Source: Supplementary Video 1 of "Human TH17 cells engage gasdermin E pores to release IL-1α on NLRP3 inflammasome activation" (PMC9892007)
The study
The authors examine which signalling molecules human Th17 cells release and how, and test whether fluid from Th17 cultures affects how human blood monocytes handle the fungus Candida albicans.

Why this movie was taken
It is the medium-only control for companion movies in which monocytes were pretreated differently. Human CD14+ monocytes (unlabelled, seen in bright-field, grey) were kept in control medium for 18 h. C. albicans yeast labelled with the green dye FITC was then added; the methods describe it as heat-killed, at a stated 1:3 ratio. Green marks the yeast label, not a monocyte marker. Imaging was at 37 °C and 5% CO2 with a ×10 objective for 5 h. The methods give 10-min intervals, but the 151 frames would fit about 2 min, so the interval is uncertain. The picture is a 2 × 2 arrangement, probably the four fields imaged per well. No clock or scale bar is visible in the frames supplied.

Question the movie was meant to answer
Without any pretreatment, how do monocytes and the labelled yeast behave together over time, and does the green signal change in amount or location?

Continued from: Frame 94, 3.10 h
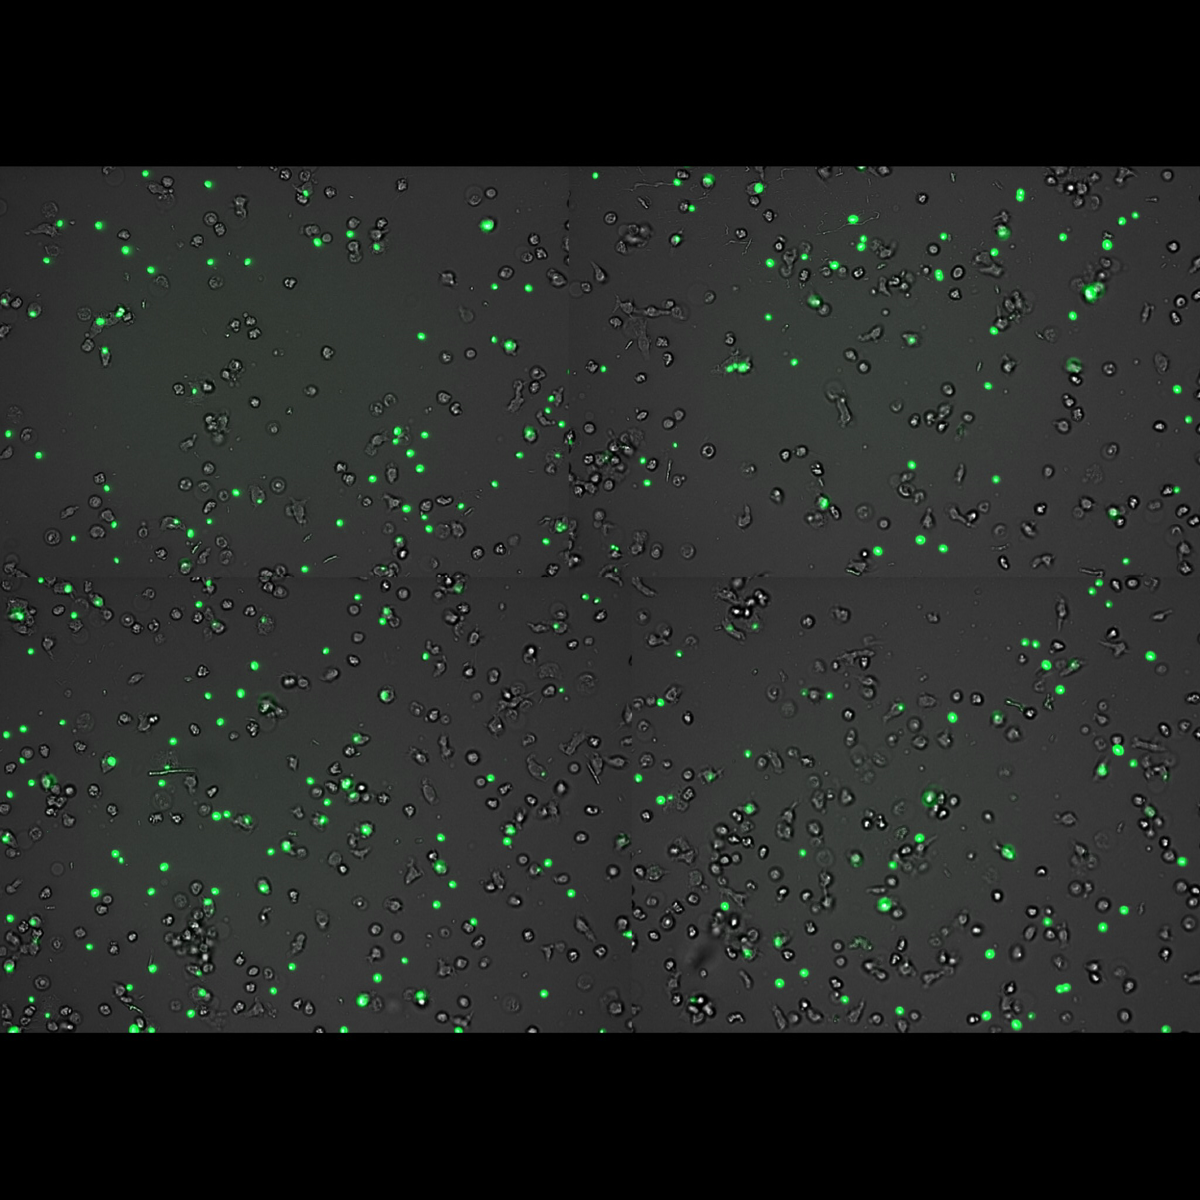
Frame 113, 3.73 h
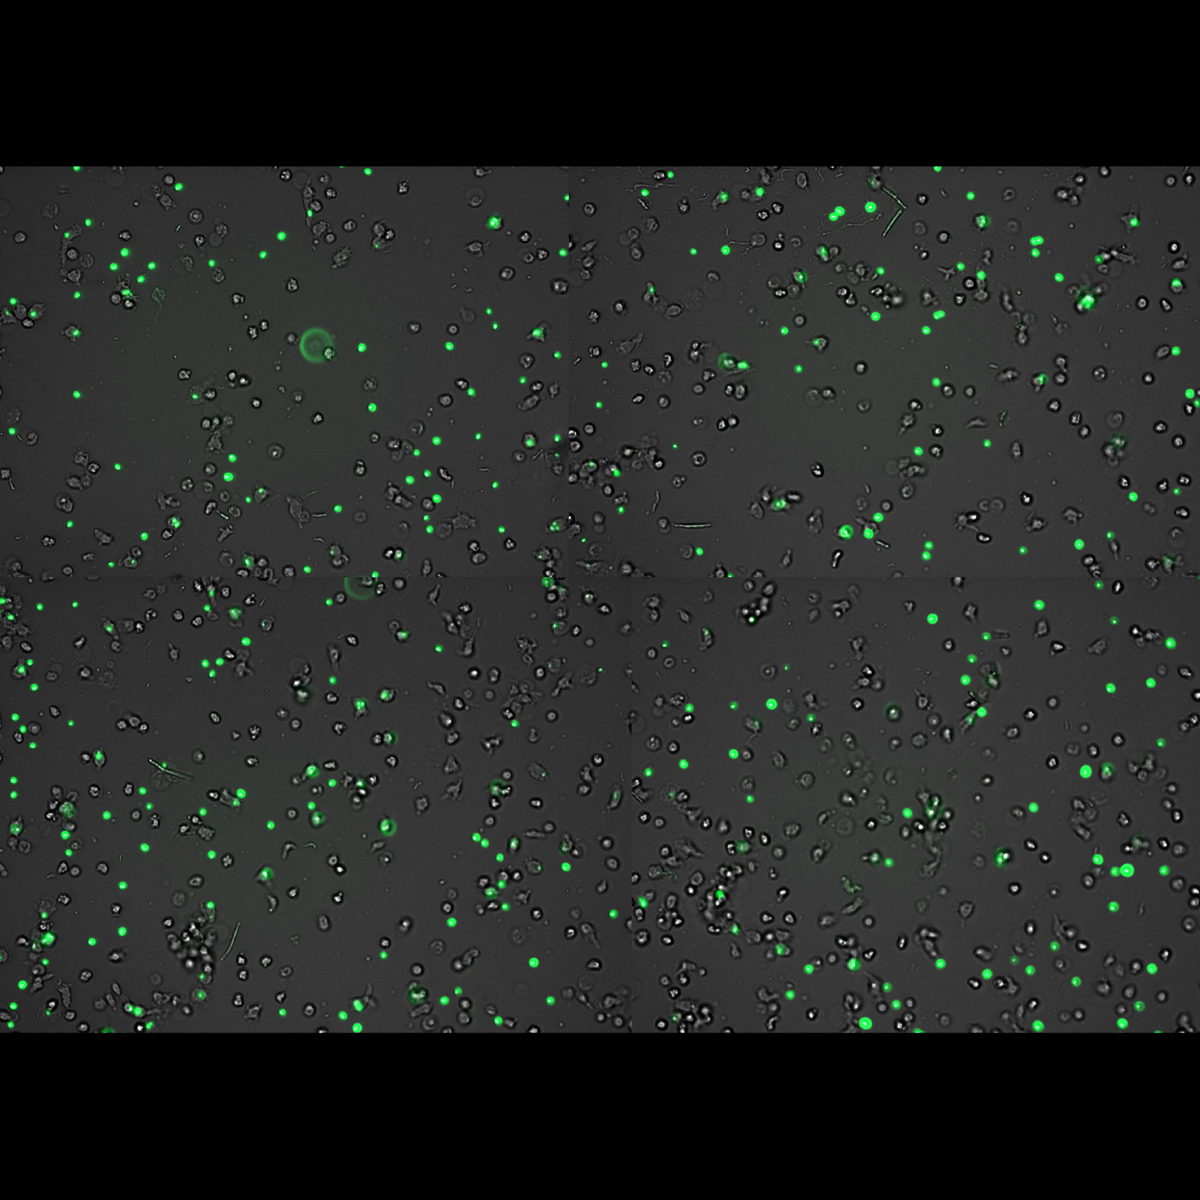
Monocytes in plain medium are now keeping yeast material they have contacted, and some gather around it, though capture remains partial. In the field with the tight knot, several cells assemble next to a FITC-labelled mass, pack together, then stretch out with bright yeast at their edge and smeared label among them. Crawling, receptor binding and cell–cell adhesion could build such a group. Nearby, one labelled monocyte barely moves and keeps its uneven label throughout while free yeast come and go, which fits ingestion or firm tethering.

Similar patches persist in all four fields, but a dim, irregular labelled piece also shifts slowly without a clear monocyte body. Dimness alone therefore cannot prove acid quenching.

Many yeast stay bright and free, and new out-of-focus rings suggest continued settling. More weakly labelled filaments are visible; one bent filament appears at nearly full length and then mostly turns, so arrival into focus fits better than hyphal growth.

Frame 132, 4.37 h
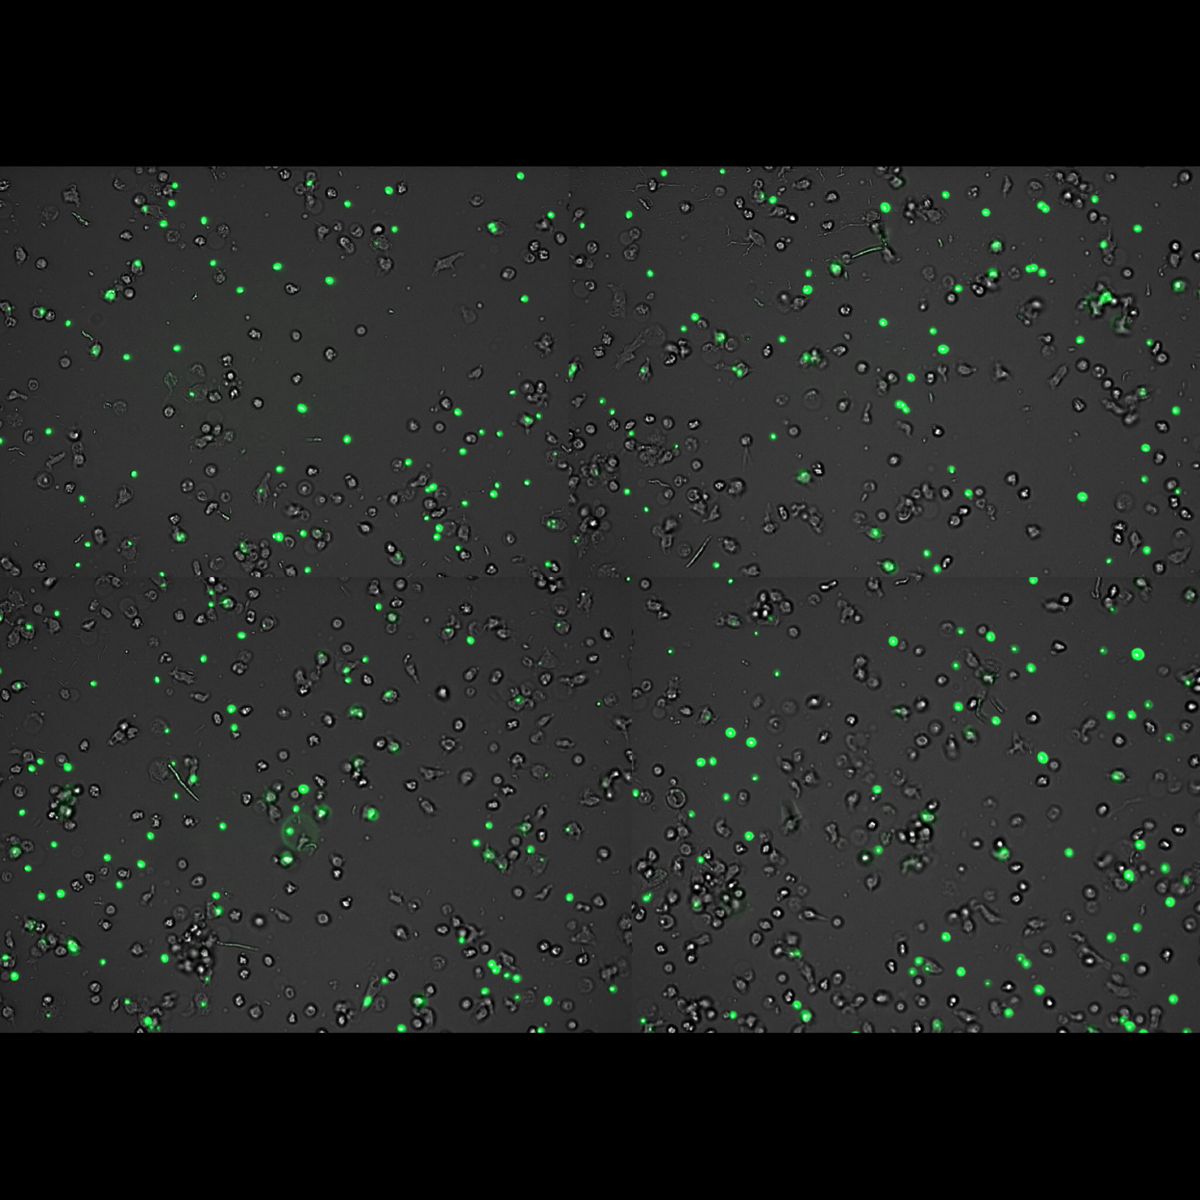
Monocytes in plain medium are packing around retained yeast material, so label is increasingly held by small groups as well as single cells. In the field with the largest clump, a dim FITC patch that had few cells beside it now lies within a compact monocyte cluster, and the clump itself now has label at its edges and a diffuse patch among some of its cells. In another field, the bright labelled mass becomes an irregular smear among several monocytes. Crawling, receptor binding and cell–cell adhesion could build such groups, and the smear might reflect yeast being pulled apart, engulfed or simply overlapped.

The group that had stretched out beside its labelled mass draws together again and keeps label, while the nearby labelled monocyte still barely moves. This persistence strengthens firm tethering or ingestion over passing contact. Monocytes also sit at the end of one filament, perhaps adhering to fungal wall.

Many yeast remain bright and free, and a new out-of-focus ring suggests settling continues. FITC is nevertheless being lost in two ways: free yeast are now typically nearly a third dimmer than at 1 h, probably through bleaching or dye loss, and several long-held labels inside or on spread monocytes have shrunk to far dimmer specks. The second, faster loss fits acid quenching, though no acid marker shows it.

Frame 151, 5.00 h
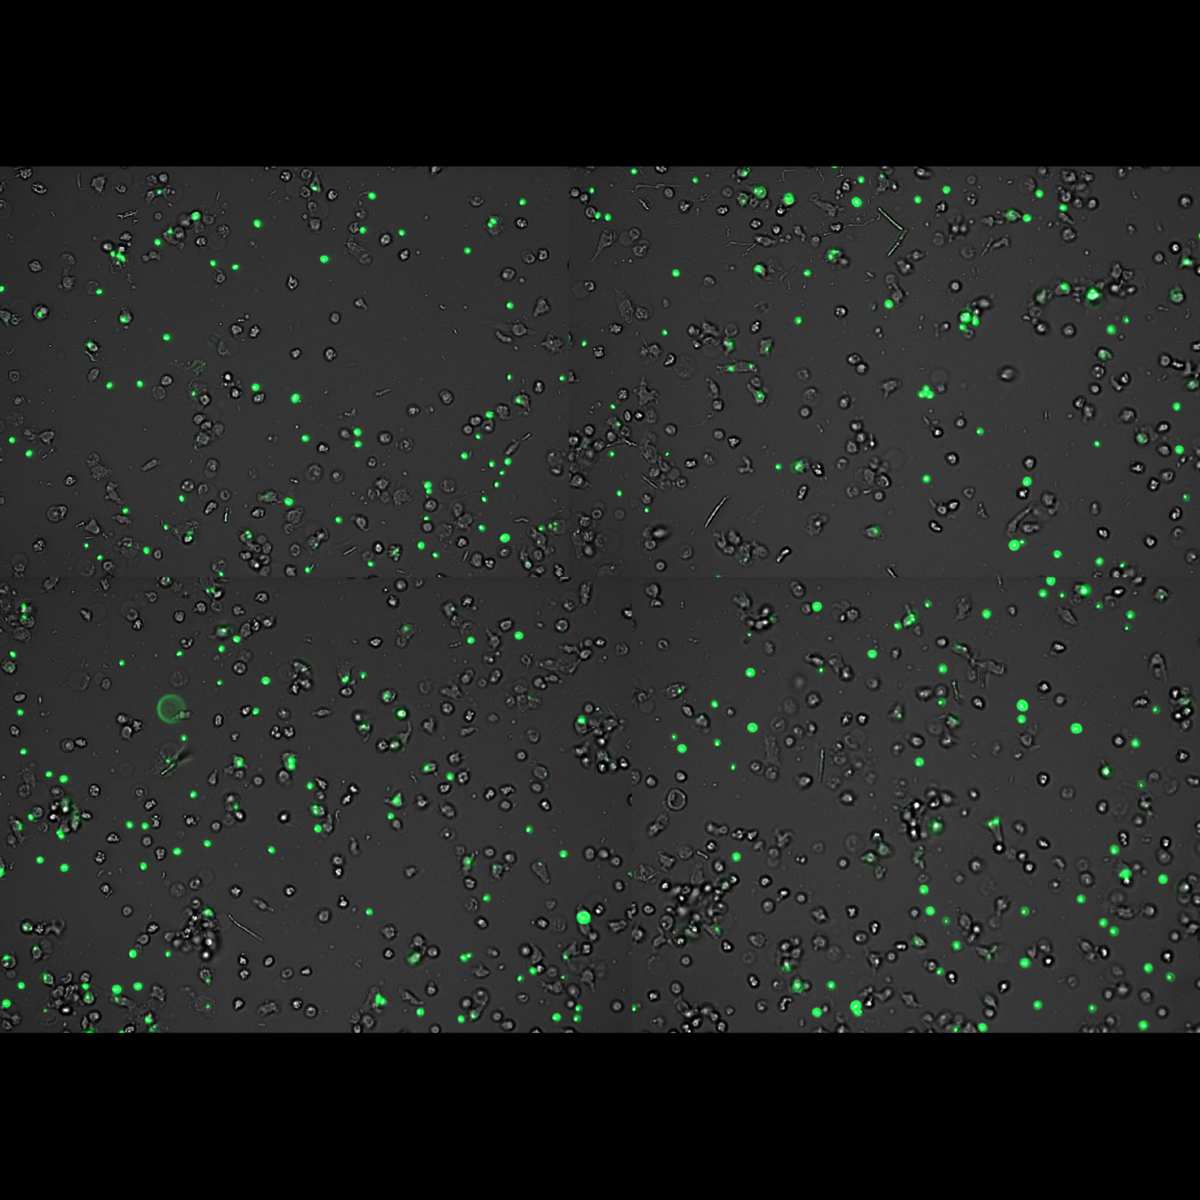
Monocytes in plain medium end the recording with partial, uneven capture: some keep yeast material through repeated reshaping, while many bright yeast remain free. In the largest clump's field, the cluster around the dim FITC patch loosens and then packs together again with label still at its edge. Nearby, a labelled monocyte shifts little and ends up elongated, still carrying its label, while loose yeast drift past. Cycles of actomyosin contraction and cell–cell adhesion could reshape these cells, with the label held by receptor tethering or ingestion.

The smeared mass I thought might be being pulled apart is now a compact, bright spot beside a chain of monocytes, so tilting or rearrangement fits better than breakdown.

Another out-of-focus ring suggests late settling, and a filament rotates at near-constant length, with no sign of growth. FITC has changed in location and in strength. Free yeast end more than a third dimmer than at 1 h, while several flat monocytes now hold only specks, about a tenth as bright as the yeast they took up. Of 37 labels followed in place for at least 80 min, 14 lost about two-thirds or more, nearly all of them at cells, against about a quarter for free yeast. Internalisation with acid quenching is therefore likely in some monocytes, but neither is shown directly.

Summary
Human monocytes in plain medium crawled, reshaped and formed reversible clumps while *Candida* yeast arrived largely by flow and settling. From 0.00 to 0.27 h, loose FITC-labelled yeast drifted together past slower monocytes; this shared drift nearly stopped by about 1 h. From about 0.47 h, out-of-focus rings followed by sharp yeast showed continuing settling, and both yeast and monocytes became more numerous in view. Most early contacts failed to hold, but from about 0.5 h one monocyte spread around a yeast and kept it, and by 1.00–1.27 h several monocytes carried yeast as they moved. Between 1.3 and 3.1 h, some held labels faded to small specks inside spread cells while free yeast stayed bright. By 3.10 h, label over or against monocytes was more common in all fields. By 4.37–5.00 h, small groups kept yeast material through repeated packing and loosening, while many bright yeast stayed free.

Receptors such as Dectin-1 probably tether yeast: blocking it strongly reduced ingestion of *C. albicans* by human monocytes in other work (PMC4643028). Actin would drive reshaping and any engulfment. Neither receptor binding nor phagosome formation is directly visible. Times assume roughly 2-min intervals.

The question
The movie answers this partly. Without pretreatment, monocytes capture labelled yeast slowly and incompletely: most label lies outside them at 0.00 and 0.27 h, a few cells hold yeast by 1.00–1.27 h, and patches are widespread at 3.10 and 5.00 h beside many free yeast. FITC amount changes in four ways. In-focus bright yeast roughly double by 0.5 h, mainly through delivery. The diffuse background more than halves by 0.5 h, before free yeast dim, probably as suspended yeast settle. Free yeast then lose about a third of their brightness by 5.00 h, probably through bleaching or dye loss; they also dim in the Th17-fluid and IL-1α-depleted companions. Last, some labels held by monocytes lose far more, up to about 90%. Binding, engulfment and overlap cannot be separated in every cell, and a dim patch alone does not prove acid quenching. Comparing capture with Th17 fluid needs matched counts from the companion movies.

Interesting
Held yeast can fade long after contact. One stayed bright on its monocyte for over an hour, then lost most of its label between about 2.1 and 2.4 h; another lost more than half within about 12 min of being taken onto a cell. In mouse macrophages, phagosomes with heat-killed *C. albicans* acidified about 2 min after engulfment (PMC4324242), so the late case may have been held at the surface first. I am confident of the selective fading and moderately confident of acid quenching. A pH-insensitive second dye on the yeast, an outside-only quencher and a block of phagosome acidification would test it.

Monocytes become more numerous in every field (0.00 versus 5.00 h), with the area they cover roughly doubling or more. Blood monocytes rarely divide, so floating cells probably settle or attach, or crawl in. I am confident of the rise, not the cause. Nuclear tracking with a yeast-free control and counts of floating cells would test this.

Weakly labelled or unlabelled rods become more visible by 3.10–5.00 h. Those followed turned or tilted without lengthening, suggesting settled fragments or fibres. However, new fungal wall would lack FITC, so growth of a few survivors is unlikely but not excluded. Calcofluor white staining, plating for viable cells and monocyte-free imaging would distinguish these.

